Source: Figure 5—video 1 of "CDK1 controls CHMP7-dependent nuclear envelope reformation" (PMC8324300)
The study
The authors use live imaging and biochemistry in cultured human cells to ask how CHMP7, an ER-localised ESCRT-III protein involved in nuclear envelope sealing, and its partner LEM2, an inner nuclear membrane protein, are regulated as cells enter and leave mitosis.

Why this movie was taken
It follows endogenous CHMP7 through synchronised mitotic exit. CAL-51 cells, with both CHMP7 copies edited to encode mNeonGreen-CHMP7 (mNG-CHMP7+/+, green), were arrested in prometaphase with STLC, an Eg5 inhibitor that gives monopolar spindles, then forced out of mitosis with the CDK1 inhibitor RO-3306. Single panel, one colour, several cells, spinning-disc confocal; no separate marker for DNA, microtubules or membrane is shown. Frames were acquired every 30 s; the printed clock runs from 0.0 to 29.5 min. Scale bar 10 µm.

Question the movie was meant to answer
How does the distribution of endogenous CHMP7 in the cell change, if at all, after CDK1 inhibition, and when and where?

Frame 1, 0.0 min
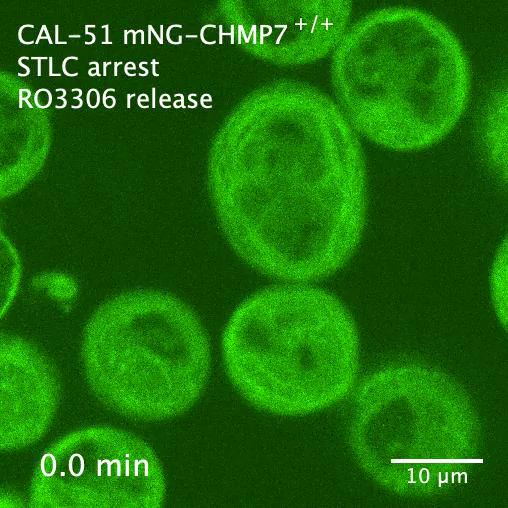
CHMP7 is an ER membrane-binding ESCRT-III protein. In other work, the inner nuclear membrane protein LEM2 recruits and activates it at the nuclear envelope re-forming around chromosomes. There it nucleates downstream ESCRT-III, which with VPS4 and spastin seals the remaining holes and clears spindle microtubules. This assembly needs restraint in mitosis, when the envelope has merged into the ER and LEM2 and CHMP7 could meet anywhere on shared membrane. STLC holds these cells in prometaphase on monopolar spindles. RO-3306 then removes CDK1 activity, so the envelope should rebuild around unsegregated chromosomes, and the movie asks whether and when endogenous CHMP7 relocates.

At the start the cells still look mitotic: they are rounded, mostly about 14 µm across, and none has a clear nuclear rim. mNG-CHMP7 is spread through the cytoplasm, stronger toward the periphery, with faint curved layers that are probably mitotic ER sheets, most obvious in the large oval cell. The diffuse haze between them may be a soluble pool or unresolved ER. Irregular CHMP7-poor zones inside the cells probably hold condensed chromosomes, which exclude ER, though without a DNA marker this is inference. I see no distinct CHMP7 puncta or enrichment around these zones, consistent with CHMP7 being dispersed and not assembled into large clusters.

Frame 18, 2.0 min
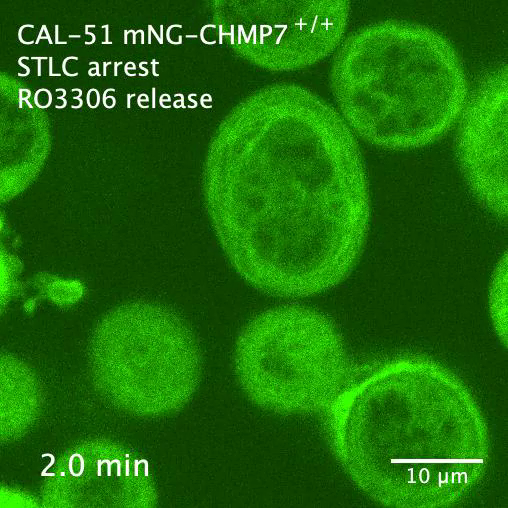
CHMP7 has not visibly relocated in the first two minutes. It still follows mitotic ER, with no puncta or rim around the presumed chromosome zones. Inhibiting CDK1 only stops new phosphorylation; phosphatases must still reverse existing marks before membrane can coat chromatin, so some lag is expected. If CDK1 phosphorylation restrains CHMP7 or its pairing with LEM2, that brake may still be on.

In the large oval cell, CHMP7-bearing layers still encircle a patchy interior, consistent with stacked ER sheets kept outside the chromosome region. The upper-right cell now shows CHMP7 strands threading between smaller dark gaps, perhaps ER between scattered chromosomes. Two lower cells show smaller, more uniform profiles, but a shift in focal plane explains this better than chromosome-zone loss.

A CHMP7-rich crescent appears along the lower-right cell, outside its rounded body. It is probably a thin, ER-rich part of this or an adjoining cell coming into focus, not nuclear-envelope recruitment.

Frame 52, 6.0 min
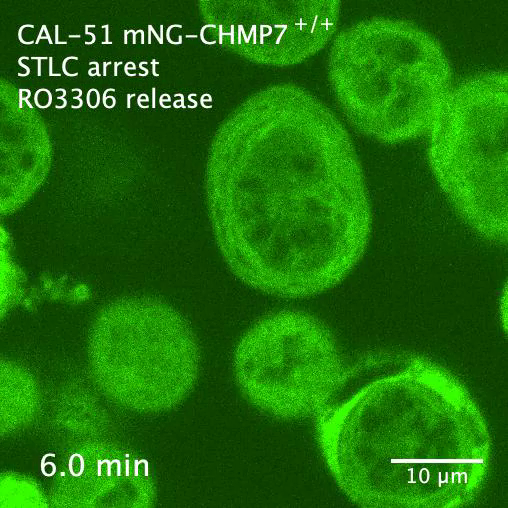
CHMP7 still follows mitotic ER and is not yet concentrated on the presumed chromosome zones. In the upper-right cell, the dark gaps and the strands between them, plain in the first two minutes, blur at about 2.5–4 min and return by 5–6 min, when curved strands run between and partly around several gaps. They are no sharper than at the start, so this is more likely cell rotation or a focal shift than ER beginning to wrap chromosomes, although a first movement of ER toward chromatin as mitotic phosphorylation falls can't be excluded. The strands are no brighter than the peripheral ER, and I see no puncta, so they give no sign of local ESCRT-III assembly.

The large oval cell keeps its layered ER, with subtler strands in its interior. The upper-right cell becomes less round and meets its right-hand neighbour, possibly as cortical contractility changes on mitotic exit. Dark zones have returned in the lower-middle cell, supporting the focal-shift explanation. The crescent has extended and brightened around the lower-right cell, outside its chromosome region, and probably belongs to an adjoining cell.

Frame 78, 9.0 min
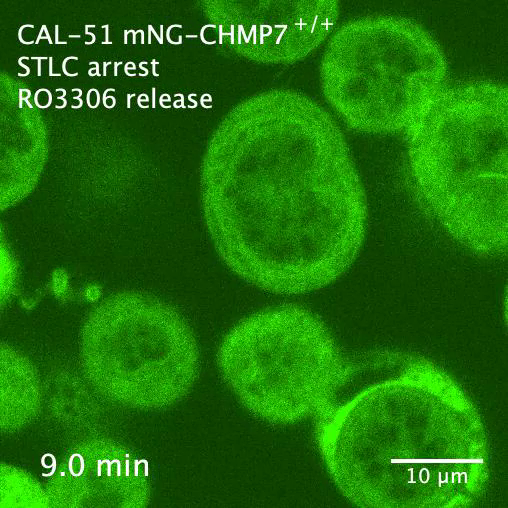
The first candidate for local CHMP7 enrichment appears in the right-hand cell. A short, sharp line emerges beside its CHMP7-poor, presumed chromosome zone at about 6.5–7 min, then persists and sharpens through 9.0 min. It could be ER flattening onto chromatin as the envelope starts to rebuild, or CHMP7 concentrating on that membrane. An ER sheet seen edge-on or a membrane fold would look similar, and without LEM2 or DNA markers I can't separate these. It is a single line, not a nuclear rim, and no comparable enrichment appears in the other cells.

The upper-right cell's internal strands become less distinct, weakening the idea of steady wrapping there. It indents beside its right-hand neighbour while the lower-middle cell loses its roundness, probably through cortical remodelling. In other work, CDK1 inhibition lets monopolar cells polarise and attempt cytokinesis, but I see no clear furrow. The lower-left cell reveals a lobed CHMP7-poor zone from about 8 min, probably chromosomes entering the focal plane.

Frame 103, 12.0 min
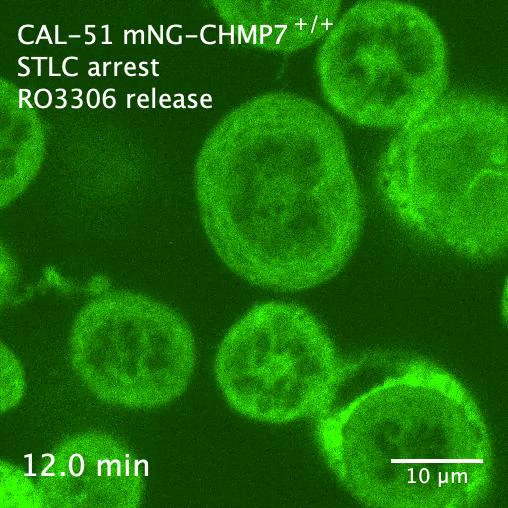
CHMP7-bearing membrane now fills the spaces between presumed chromosomes in several cells, but it still forms neither rims nor clear puncta. In the upper-right cell, gaps sharpen from about 10.5 min, leaving a CHMP7-rich centre with spokes between them by 12.0 min. The lower-middle cell develops a similar rosette from 9.5 min, and the lower-left cell gains strands between elongated gaps. This resembles a monopolar array: chromosomes surround a single pole, with ER at the pole and between them. ER may be moving inward as CDK1 activity falls, though chromosome clustering or a focal shift could also expose it.

In the right-hand cell, the sharp line lengthens and arches while its CHMP7-poor zones fade. From about 10.5 min a coarse, perforated network spreads along its outer margin facing the large oval cell, with a second curved line between the network and the cell body. The network's place at the cell edge fits peripheral ER sheets and tubules, perhaps in a thin skirt of this or an adjoining cell, rather than nuclear envelope; the bending inner line could be a membrane fold as easily as early envelope. The upper-right cell rounds up again, so its indentation was not a committed furrow.

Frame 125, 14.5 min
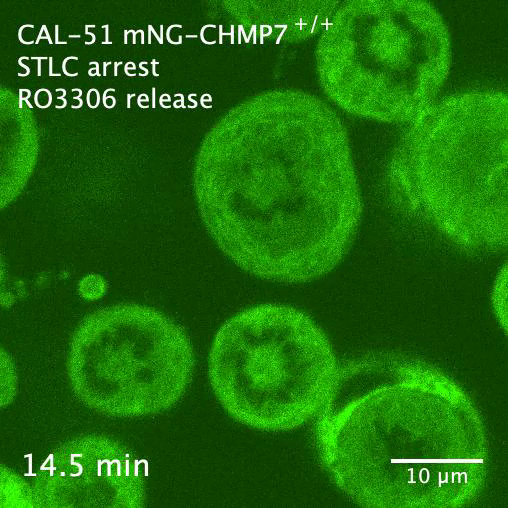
The chromosomes are probably gathering into a shell around each monopole, leaving CHMP7-bearing cytoplasm and ER both inside and outside it. In the lower-middle and upper-right cells, the separate CHMP7-poor gaps join into a nearly continuous ring from about 13 min, as the spokes between them thin and the CHMP7-rich centre rounds up. The large oval cell gains a CHMP7-richer centre partly bordered by dark zones over the same period, and the lower-left cell trades elongated gaps for a partial ring. Similar change in four cells favours a shared mitotic-exit process, probably chromosome clustering as CDK1 activity falls, though a field-wide focal drift could contribute.

CHMP7 still forms no sharp rim on either face of these rings and no clear puncta. The bright centre is about as strong as peripheral ER, so exclusion by chromatin explains it without recruitment. In the right-hand cell, the perforated network fades and the arched line weakens without growing into a rim, making early envelope less likely there.

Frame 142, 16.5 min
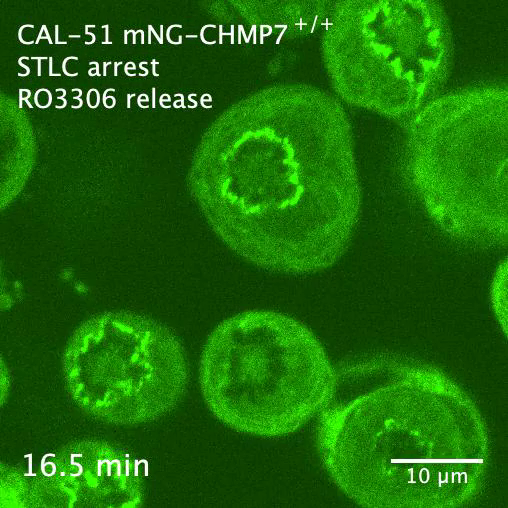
CHMP7 now abruptly concentrates where the nuclear envelope should be re-forming, the first clear relocation in this movie. Isolated puncta appear at about 15.0 min on the outer face of the presumed chromosome shell in the lower-left and, faintly, large oval cells. By 15.5 min they multiply, also in the upper-right cell and a cell at the bottom edge, often first on the side facing more cytoplasm. The upper-right rim is nearly complete by 16.0 min and the large oval cell's by 16.5 min, about 4.5 µm from its centre, while the lower-left rim is still beaded. The lobed outline probably follows individual chromosomes.

The rim is far brighter than surrounding ER, so membrane wrapping alone is an unlikely explanation. Falling CDK1 phosphorylation probably lets CHMP7 assemble with LEM2 once LEM2 has gathered on chromatin, though neither is labelled here. The polar side of the shell shows no matching rim. Dense microtubules could keep membrane away, but a nocodazole-arrested cell from the same study also starts on the outer face, so the monopole is not needed for this pattern.

Timing is set cell by cell: the lower-right cell is just starting, while the lower-middle cell has a chromosome ring in focus but no rim, which argues against focal drift.

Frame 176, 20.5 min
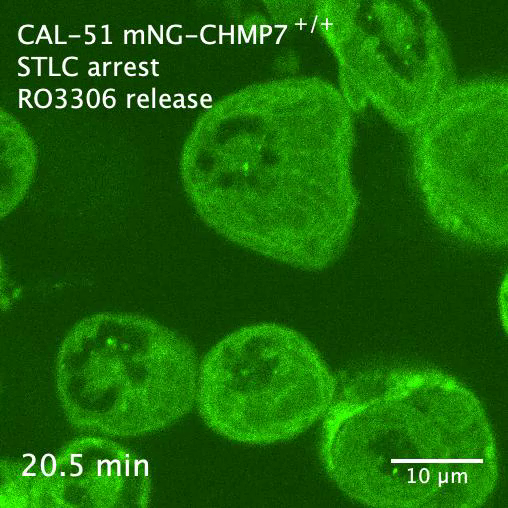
CHMP7's assembly at the re-forming envelope is transient, and it proceeds from the outer face of the chromosome shell to the polar face. In the large oval cell, the rim stays nearly continuous as it moves inward through the shell, from about 4.3 µm from the centre at 16.5 min to 2.3 µm at 18.0 min. CHMP7 then borders the CHMP7-rich centre, with chromosome zones outside it, and breaks into puncta by 19.0 min. In the lower-left cell, the outer rim fragments first, at 17.0–17.5 min, as CHMP7 gathers on the inner face. The polar side may simply receive membrane and LEM2 later; in a HeLa cell released from STLC in the same study, LEM2 also reaches the outer face first and the interior about 2 min afterward. Monopole microtubules may slow closure but can't be the whole cause, because the outer-to-inner order persists in a nocodazole-arrested cell.

The lower-right cell closes a ring at 17.0 min. The lower-middle cell starts then, forms a thick rim by 17.5 min and has only scattered puncta by 18.5 min. By 20.5 min few remain anywhere, and CHMP7 is largely back in the ER and cytoplasm. VPS4 probably disassembles the polymers, as in other work (PMC6286407), though sealing is not shown here. Chromosome zones now look smoother and rounder, consistent with enclosed, CHMP7-excluding nuclei. The large oval and upper-right cells lose their roundness, fitting continued mitotic exit.

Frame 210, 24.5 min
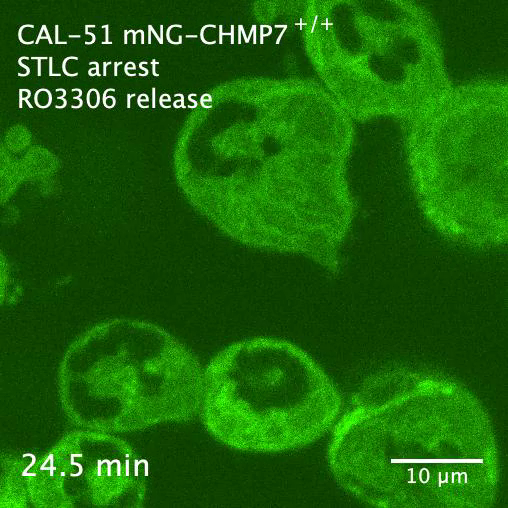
The last CHMP7 assemblies now clear, and the re-formed nuclei grow while keeping CHMP7 out. In the large oval and lower-middle cells, the remaining puncta lie beside the CHMP7-rich centre and are gone by 23.0 min. In the lower-left cell they lie between chromosome lobes, and the last goes by 23.5 min. These may mark the last holes to seal, probably dismantled by VPS4.

In the lower-middle cell, patchy CHMP7-poor zones merge into a broad, scalloped ring around a small CHMP7-rich centre, and their in-plane area rises about threefold, from 13 to 41 µm²; it nearly doubles in the large oval cell and grows by about half in the lower-left cell. Nuclear import and chromatin decondensation probably swell and join the lobes, though a nucleus rising into focus may add to this. In other work, CHMP7 is kept out of nuclei by XPO1-mediated export (PMC12715200), which would keep it from LEM2 in interphase and explain why no rim persists.

The large oval cell polarises, drawing out a pointed tip opposite its off-centre nucleus, while the lower-left cell tapers. Both resemble monopolar mitotic exit, without a completed division. A cell at the left edge extends rounded lobes, probably blebs.

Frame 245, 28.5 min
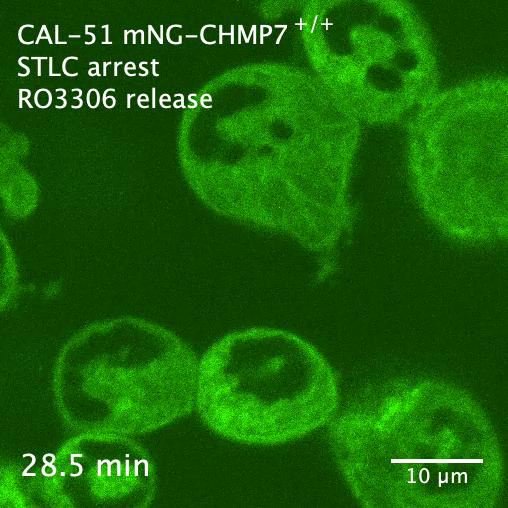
CHMP7 has settled into a steady, interphase-like distribution: it fills the ER and cytoplasm, stays out of the nuclei and shows no new rim or puncta. The brief wave of assembly is therefore over, although the envelope-ER membrane it could bind should still be present. Nuclear export may be what now keeps CHMP7 from LEM2, but this movie does not test that.

The nuclei keep smoothing, and growth levels off in the lower-middle cell. In the upper-right cell, irregular CHMP7-poor zones resolve into sharply bounded ovals. In the large oval cell, one small round zone still stands apart near the former pole, a second smaller one separates by about 25 min, and a thin CHMP7-bearing septum crosses the main curved nucleus from about 26 min before fading by 28 min. These could be separately enclosed chromosomes or lobes joined out of plane. The lower-left nucleus becomes a broad crescent facing the CHMP7-rich former pole, while the lower-middle cell keeps a small CHMP7-rich island, probably cytoplasm in a nuclear invagination or channel.

In the large oval cell, ER strands run toward the tapered end, probably along microtubules, as its tip thins. At about 27 min the bright line along the lower-right cell fragments as a lobed nucleus around a CHMP7-rich centre comes into view there, so a focal change explains this better than membrane rearrangement.

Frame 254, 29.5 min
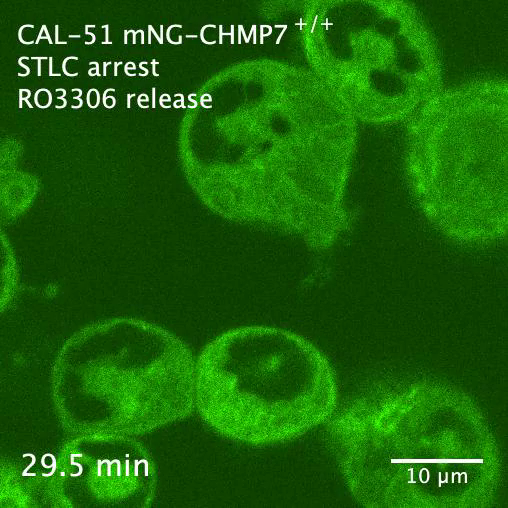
CHMP7 ends the movie still dispersed through ER and cytoplasm and excluded from the nuclei, with no second wave of assembly. In the cells that could be followed, recruitment began about 15–17 min after the clock started and had cleared by about 23.5 min. This is consistent with falling CDK1 activity permitting assembly that is then actively undone, rather than simply switching CHMP7 on.

In the large oval cell, the thin CHMP7-bearing septum seen at about 26–27 min sharpens again at 29.0–29.5 min, splitting the upper nuclear region into lobes. It is dimmer than nearby ER, so it is probably membrane and cytoplasm between neighbouring nuclear lobes drifting in and out of focus, not new ESCRT-III assembly. This supports a lobed or multi-part nucleus, as expected when unsegregated chromosomes are wrapped where they lie.

The same cell's tapered end becomes blunter as its fine extension fades, probably by retraction or leaving the focal plane. Small bright patches in the right-hand cell lie along its outer margin, so they are more likely cortical ER than nuclear-envelope recruitment.

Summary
CHMP7 is an ER-bound ESCRT-III protein that, in other work, LEM2 recruits to holes in the re-forming nuclear envelope. In these monopolar cells, CHMP7 stayed in mitotic ER and cytoplasm for about 15 min, with no clear puncta or rim on presumed chromosomes (0–14.5 min). Around 13–14.5 min, CHMP7-poor chromosome zones joined into shells around CHMP7-rich centres. CHMP7 then assembled abruptly on the shell's outer face: puncta from 15.0 min, jagged rims by 16.0–16.5 min, and about 2 min later in the lower-middle cell. Assembly moved inward to the polar face by 18.0–18.5 min, most puncta had gone by 20.5 min, and none was clear from 23.5 min. CHMP7 returned to ER and cytoplasm, excluded from lobed nuclei that grew until about 24.5 min and smoothed through 29.5 min, as two cells polarised or tapered. Falling CDK1 activity probably permits CHMP7–LEM2 assembly, and VPS4 probably dismantles it once holes close; neither step is shown directly.

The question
Endogenous CHMP7 does change its distribution: it relocates briefly from ER and cytoplasm to the surface of presumed chromatin, then disperses. Frames at 15.0–16.5 min show puncta becoming outer rims, 17.0–18.5 min show the polar face, and 20.5–23.5 min show clearance; 0.0, 14.5 and 29.5 min give the dispersed states before and after.

The movie answers when clearly, for six cells that assembled CHMP7 in view (one cut by the bottom edge), and where only partly, because no DNA, LEM2 or envelope marker confirms the site. The right-hand cell showed no convincing rim. Without a CDK1-active control or phosphorylation readout, this movie cannot show that CDK1 restrains CHMP7 directly. In the same study, CHMP7 with serines 3 and 441 changed to alanine forms puncta scattered through the cytoplasm, which suggests that those sites help restrain it.

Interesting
1. CHMP7 assembles on the outer face before the polar face, its rim moving inward by about 2 µm in 1.5 min in the large oval cell. I am fairly confident of the order, less of the cause. A nocodazole-arrested cell in the same study shows the same order, so monopole microtubules are not required; late arrival of membrane and LEM2 inside the shell is a better guess. Test: image DNA, LEM2 and CHMP7 together in 3D, with and without a monopole.

2. Chromosome clustering and CHMP7 assembly can separate. The lower-middle cell had a chromosome ring by 14.5 min but recruited CHMP7 only at about 17 min, within 30–60 s. A switch, perhaps LEM2 crossing a threshold, could explain this. Moderate confidence, from few cells. Test: track LEM2, CHMP7 and a CDK1-activity sensor in many cells, varying phosphatase activity.

3. Nuclei end lobed, with an apparent CHMP7-rich island inside the lower-middle nucleus and small round bodies apart from the large oval cell's main nucleus. Some lobes may be separate micronuclei, and the island a cytoplasmic channel left by the monopole. Low confidence from single planes. Test: z-stacks with lamin and import reporters, photobleaching between lobes, or correlative electron microscopy.

